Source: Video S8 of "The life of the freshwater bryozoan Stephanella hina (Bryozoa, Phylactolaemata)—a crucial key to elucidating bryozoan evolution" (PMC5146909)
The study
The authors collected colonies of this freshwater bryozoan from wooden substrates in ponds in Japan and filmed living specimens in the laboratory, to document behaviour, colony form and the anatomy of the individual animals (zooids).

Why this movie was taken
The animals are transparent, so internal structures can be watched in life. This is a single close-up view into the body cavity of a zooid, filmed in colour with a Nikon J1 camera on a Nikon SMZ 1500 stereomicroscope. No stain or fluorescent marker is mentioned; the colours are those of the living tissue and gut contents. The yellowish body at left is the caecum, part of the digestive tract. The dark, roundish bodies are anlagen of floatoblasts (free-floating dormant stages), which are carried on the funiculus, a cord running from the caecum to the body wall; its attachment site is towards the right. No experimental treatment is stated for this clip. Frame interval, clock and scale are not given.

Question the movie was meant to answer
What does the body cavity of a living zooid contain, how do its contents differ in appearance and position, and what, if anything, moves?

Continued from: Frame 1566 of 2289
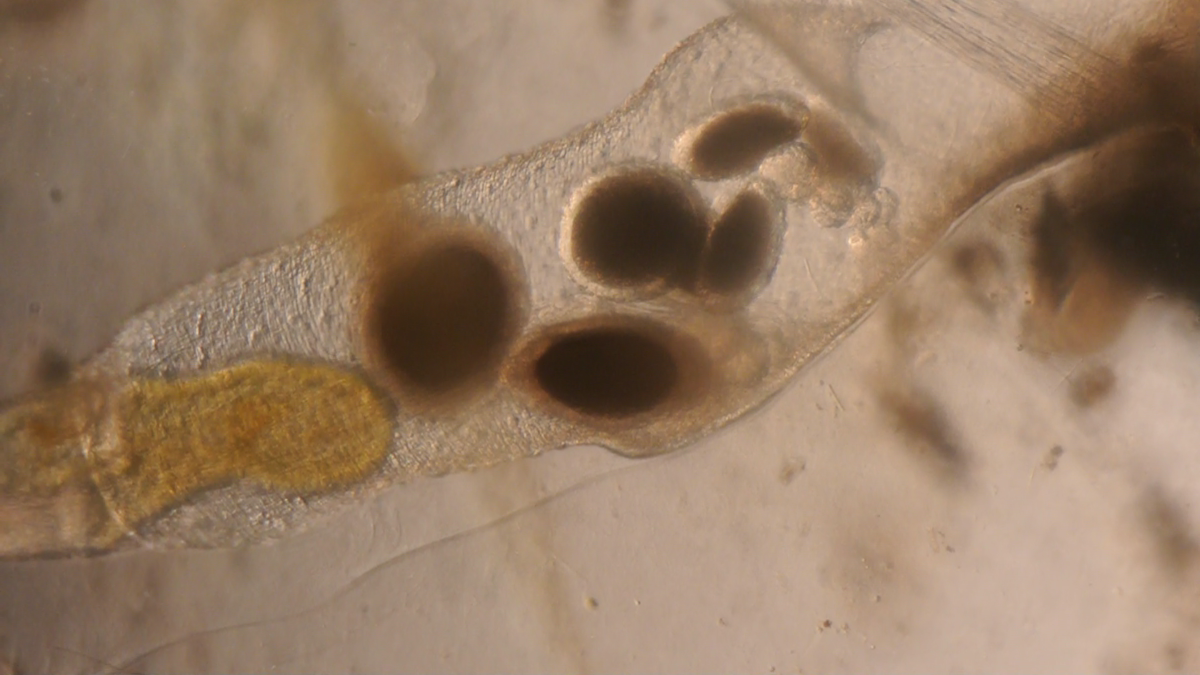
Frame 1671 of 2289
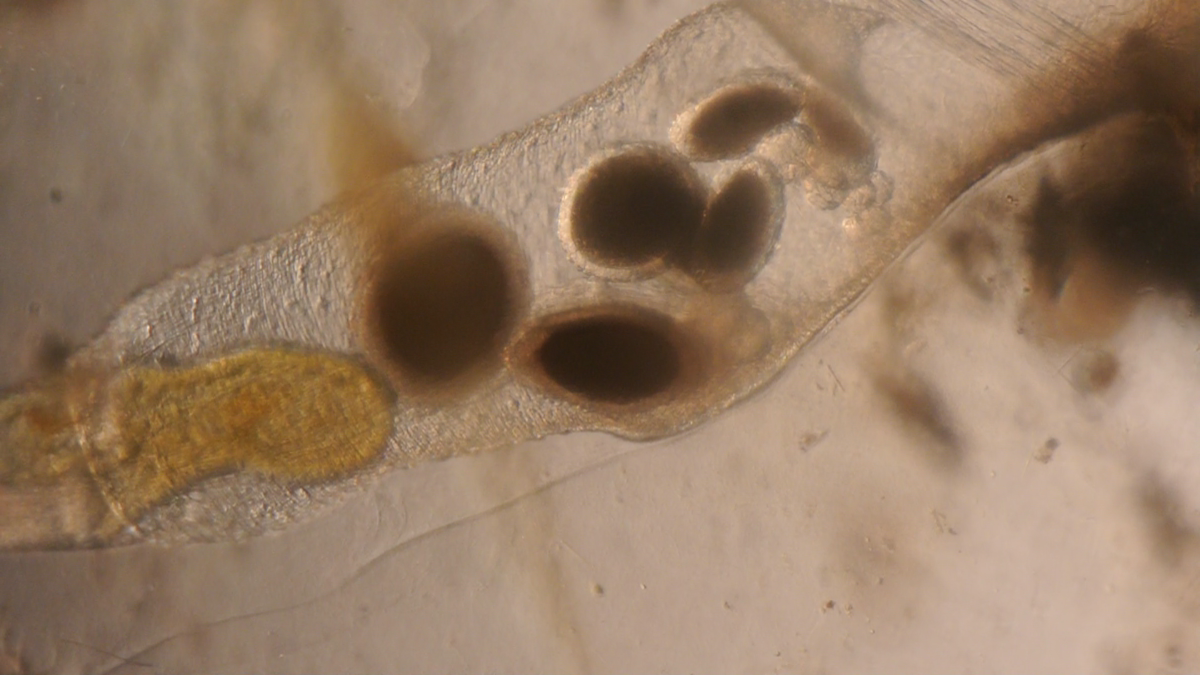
The zooid runs another small slacken-and-pull cycle. For about two-thirds of the interval the notched pair and upper spindle creep back toward the caecum end, and the caecum with its base crease retreats nearly as far. From about frame 1641 the movement reverses and within some 30 frames returns the pair to slightly beyond its starting position along the axis, with caecum and crease advancing too.

Debris outside drifts gradually toward the upper side throughout, so most of the sideways rise is movement of the preparation or colony. Along the axis the debris hardly moves, so the slackening and the pull are internal. The pair and upper spindle also rise somewhat more than the debris.

The pair moves a little further than the caecum, and the large and lower anlagen move least, but all reverse together. Contraction of the retractor or longitudinal body wall, with the anlagen carried by a loose funiculus and displaced fluid, explains this without a pull by the funiculus itself. The anlagen turn little, the tan neighbour stays slim, and the caecum keeps its waist, so neither maturation nor peristalsis is evident.

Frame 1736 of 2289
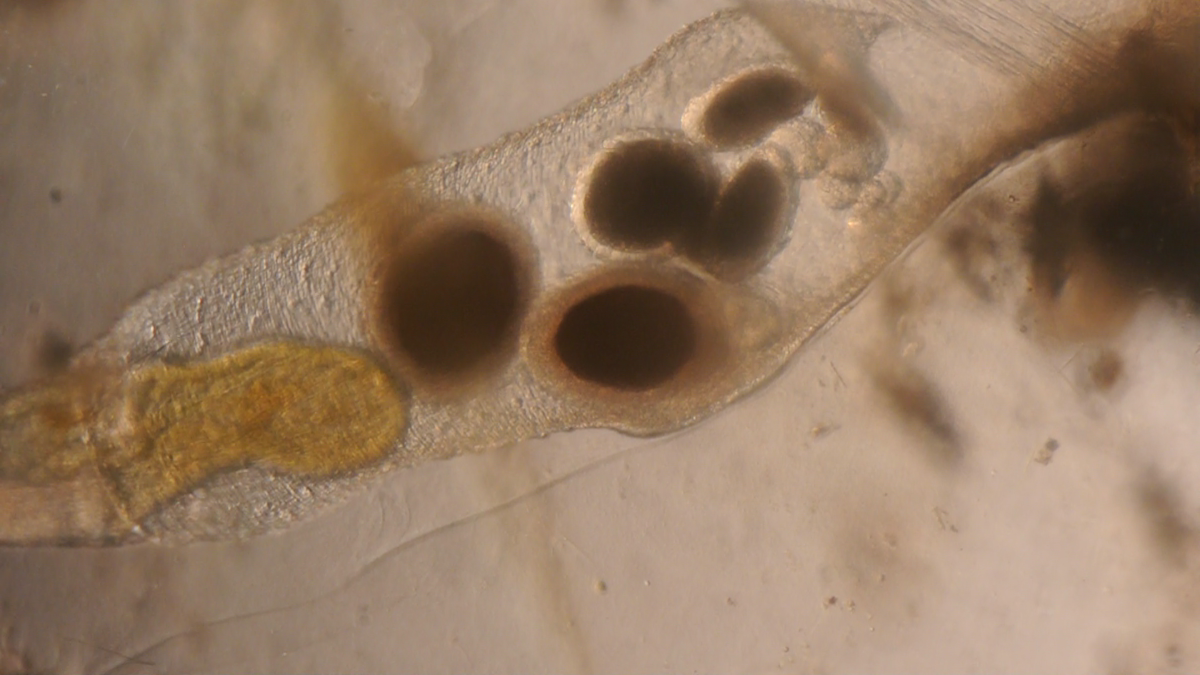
The zooid keeps drawing in toward the attachment side, and the lower anlage now travels furthest. The caecum, the crease at its base, the large anlage and the notched pair advance by similar amounts, the upper spindle, already crowded against the attachment region, much less, while outside debris stays nearly fixed. Most of the movement comes early, followed by a slower further advance. Because the crease around the caecum's base moves with the caecum, retractor contraction or shortening of body-wall muscle fits.

The lower anlage, usually among the least mobile, advances about twice as far as the caecum, rises toward the pair and turns most. Its core deepens without lengthening, to nearly three-quarters as wide as it is long, and its pointed envelope becomes a rounded ring. This is the third such broadening, each during or just after a drawing-in, so it is again most simply tilting toward face-on as the zooid shortens. The lobed cluster shows more separate rounded lobes, consistent with several young buds, though turning or focus may have revealed them. The caecum keeps its waist, with no peristaltic wave.

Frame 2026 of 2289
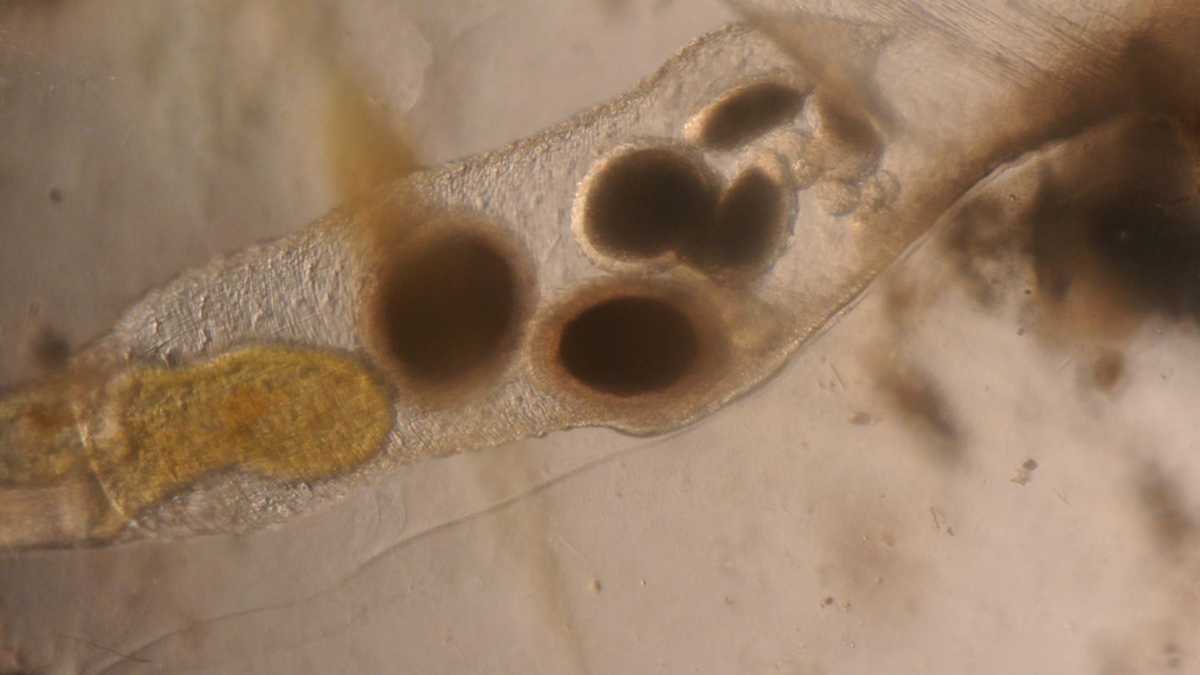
The zooid holds its shortened state for most of this interval and starts to re-extend only near the end. The caecum and the crease around its base slip back very little until about frame 1990, then begin to withdraw from the attachment side. Meanwhile the upper wall sinks inward and the lower wall shifts less, so the coelom becomes slightly slimmer. This fits sustained, slowly fading muscle tension in a fluid-filled body, though a pull from the polypide remains possible. Most outside debris stays fixed; a few loose particles drift in different directions, pointing to local water movement rather than a jolt.

The anlagen mostly sink with the upper wall, gradually and nearly all together, and hardly move along the axis. The upper spindle thins and the pair's smaller member becomes more angular, probably by turning. The lower anlage's core stays broad, so its tilt does not simply reverse as the zooid slackens. The caecum keeps its waist, with no peristaltic wave.

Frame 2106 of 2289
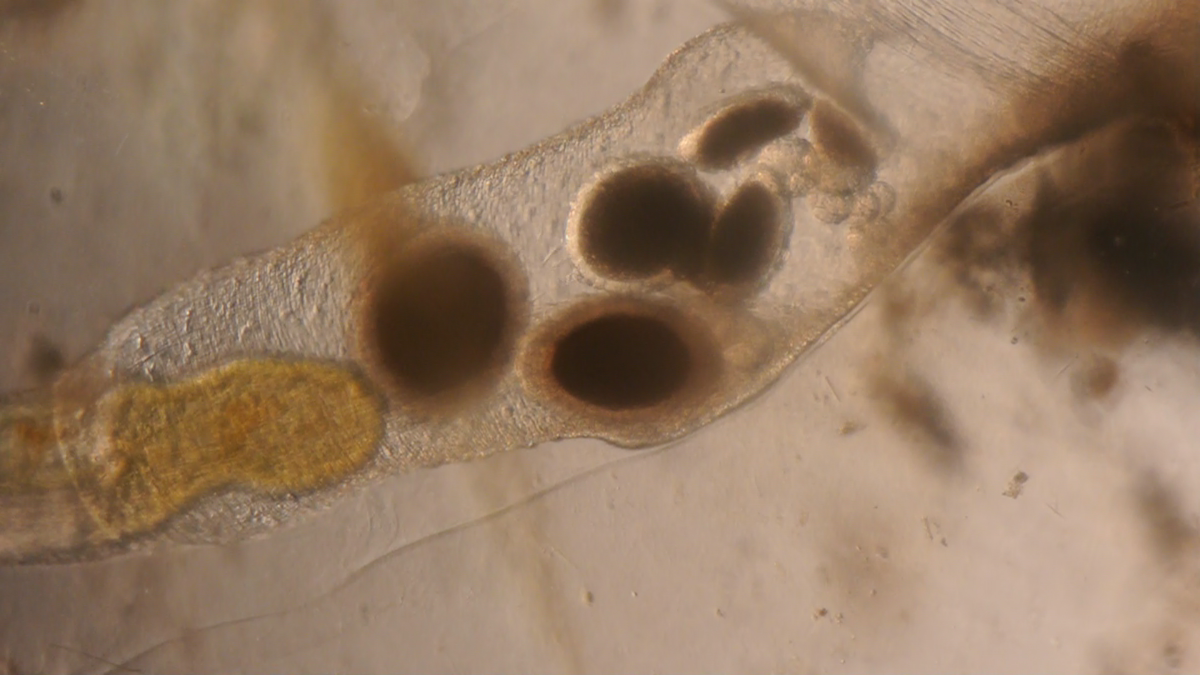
The zooid's re-extension speeds up. The caecum and the crease around its base withdraw from the attachment side, the crease about as far in these 80 frames as over the whole preceding interval or further. Debris outside drifts the same way and toward the lower wall, so roughly half of what is seen is a shift of the preparation or colony; the rest belongs to the animal. A small, brief forward twitch of the caecum interrupts the retreat. Fading tension in the retractor, with pressure from the body wall, would explain the withdrawal.

The large and lower anlagen follow the caecum about equally, the notched pair less and the upper spindle hardly at all, and the pair, upper spindle and lower anlage all sink further than the debris. The gap between the pair and the large anlage therefore widens a little, again suggesting a slack tether. The pair's smaller member separates more clearly from its partner, and the tan neighbour sharpens into a smooth spindle, probably through slight turning and better focus rather than maturation. The crease around the caecum's base becomes fainter, as relaxation of the body wall would allow. The waisted caecum shows no travelling contraction.

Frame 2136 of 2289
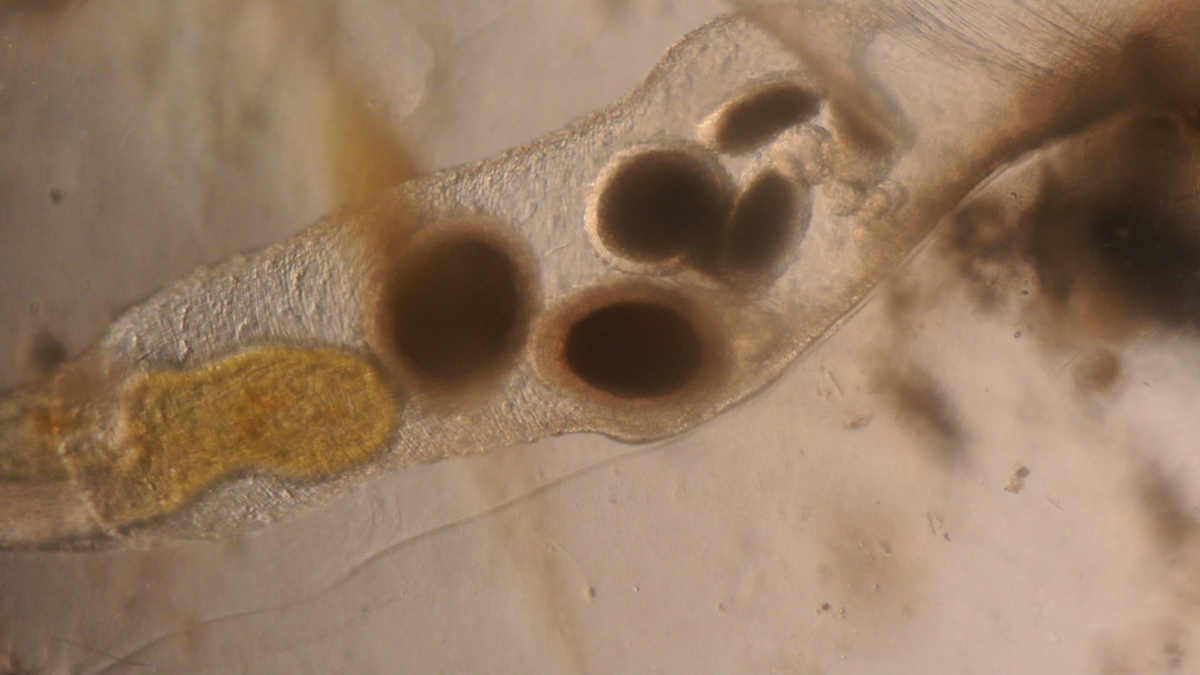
The zooid stops relaxing and pulls in again toward the attachment side, at a steady, fairly fast pace from the start of the interval to its end. The caecum, the crease around its base and all the anlagen advance together by about a tenth of the large anlage's width, regaining what the slackening had lost. A quicker rise toward the upper wall at the very end is mostly shared by outside debris and so is largely movement of the preparation or colony. The crease sharpens again, which supports the idea that its earlier fading reflected a slack body wall. Retractor or longitudinal body-wall muscle probably contracts here.

The crease and notched pair go slightly further than the caecum's tip and the large anlage, but the parts start together, so a separate pull by the funiculus is not needed. The lobed cluster and tan neighbour crowd toward the attachment, where the neighbour becomes harder to see, probably through tilting or overlying material.

The caecum's base advances slightly more than its tip and its waist deepens. Passive compression or bending explains this adequately, but local gut-wall contraction cannot be excluded; no wave travels along it.

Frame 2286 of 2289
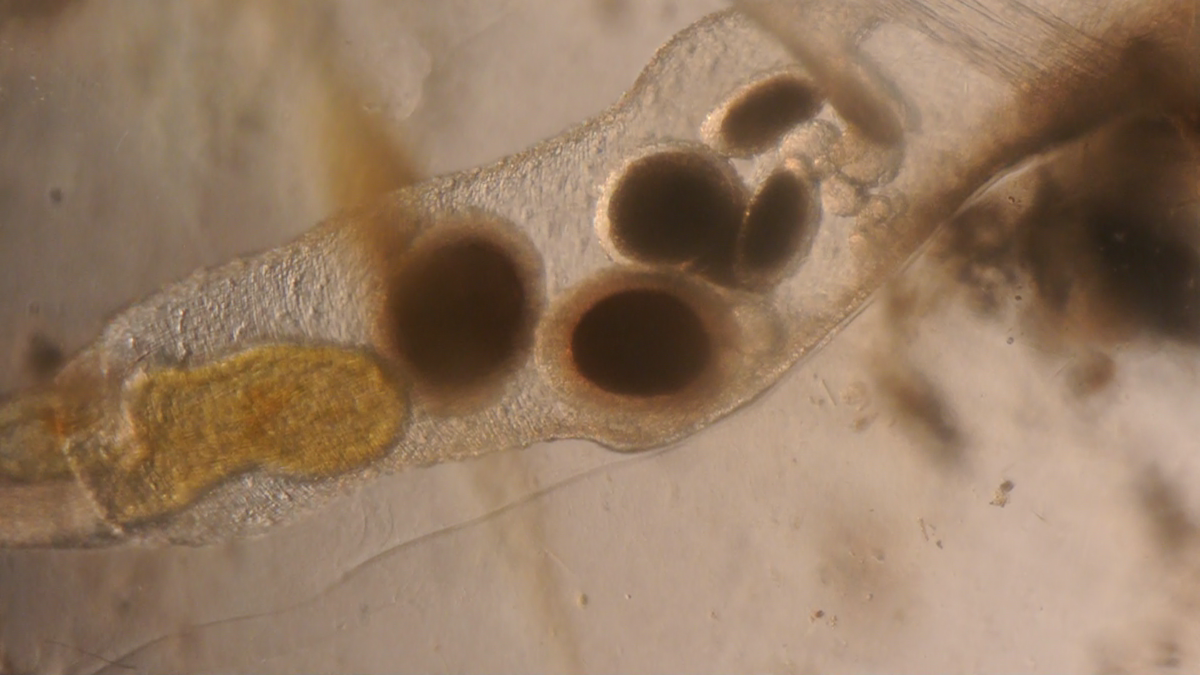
The zooid completes its pull and then keeps drawing in toward the attachment side, with a pause, a slow creep and a slightly quicker step at the end. Outside debris drifts slightly the opposite way, so the advance belongs to the animal. The notched pair travels furthest, the caecum, its base crease and the large and lower anlagen somewhat less and about equally, and the upper spindle least. Gentle shortening by the retractor or body wall, with the anlagen carried on a flexible funiculus, would fit; the muscle itself is still unresolved.

The lower anlage's core broadens again, to four-fifths as wide as it is long, so it now lies almost face-on. The pair's smaller member progressively narrows instead, and a bright seam opens against its partner, showing two separately enclosed bodies. The lobed cluster resolves into a row of rounded lobes, smallest nearest the body wall, as expected of young buds strung along the funiculus, and the tan neighbour reappears, so it had only been obscured. A pale rounded body beside the lower anlage also sharpens, possibly a young bud or part of its envelope. Turning and focus explain these changes better than maturation.

The caecum's tip and base advance about equally, with no peristaltic wave.

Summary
The zooid works as a soft, fluid-filled chamber in which a feeding gut, a brood of dormant stages and freely moving coelomic cells share one coelom. Slender threads, probably coelomocytes, keep changing place in the fluid, most clearly in frames 1–29 and around 1500, and fine movement within the coelom stays well above that of the water outside throughout. More slowly, the zooid shortens and slackens. With no clock, times are frame numbers. Pulls toward the attachment side began at about 165, 1125, 1377, 1641 and 2105, with slower drawing-in to 481 and from 2153 to the end; slow withdrawal of the caecum filled most of the time between, apart from a near-stationary hold from about 1737 to 1990. The caecum, the crease at its base and the anlagen start each pull nearly together, so retractor or longitudinal body-wall muscle is the likeliest motor. The shifts near 121 and 1561–1566 were mainly movement of the preparation or colony. Over the movie the caecum ends near where it began, while the notched pair gains roughly three-quarters of the large anlage's width, opening a gap. Outlines changed mainly by tilting; neither maturation nor a peristaltic wave was seen.

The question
The movie answers much of this. The contents are a yellow, waisted caecum; five dark anlagen with paler envelopes, one near the caecum and the others further along; a translucent tan body and a cluster of rounded lobes nearest the attachment (frames 1, 1736, 2286); and thread-like bodies loose in the fluid (1–29, 1501–1529). The paler bodies are probably younger, but no development was followed. Three things move: the threads in the coelom, the gut with the body wall, and the anlagen, which travel unequally and turn. The authors' other clips show coelomocytes circulating by ciliary beating; here cilia are not resolved. Which muscle acts is not resolved either, and the funiculus cannot be traced along its whole length.

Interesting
1. The anlagen behave like a loose chain that gains ground: pulls carry gut and anlagen forward together, but in several slackenings the gut slips back further than the notched pair (compare 1206–1376 with 1377–1441). No muscle was detected in the funiculus of this species (PMC7654017), although a later survey lists funicular muscle for all phylactolaemates (PMC13171971), and in retracted polypides the funiculus lies in loops (PMC7654017). Slack gathering in those loops could explain the gain. Confidence is moderate for the pattern, low for the cause. Timed recordings with phalloidin staining and a muscle relaxant would test it.

2. The lower anlage's core broadens from about 0.4 to 0.8 times its length, in steps during or just after drawing-in and with partial reversals (1, 481, 925, 1477, 1736, 2286), while the pair's smaller member narrows. Lens-shaped bodies, each free to tilt, would explain this; confidence is high for tilting, moderate for separate tethering. Three-dimensional live imaging or serial sections would test it.

3. A bundle of parallel fibres near the upper attachment side is faint at 1 and sharp by 1206, probably because the focus changed. It could be retractor muscle, perhaps of a neighbouring zooid, since the retractor starts on the basal wall. Confidence is low. Wider-field filming while touching the neighbour, plus muscle staining, would test it.

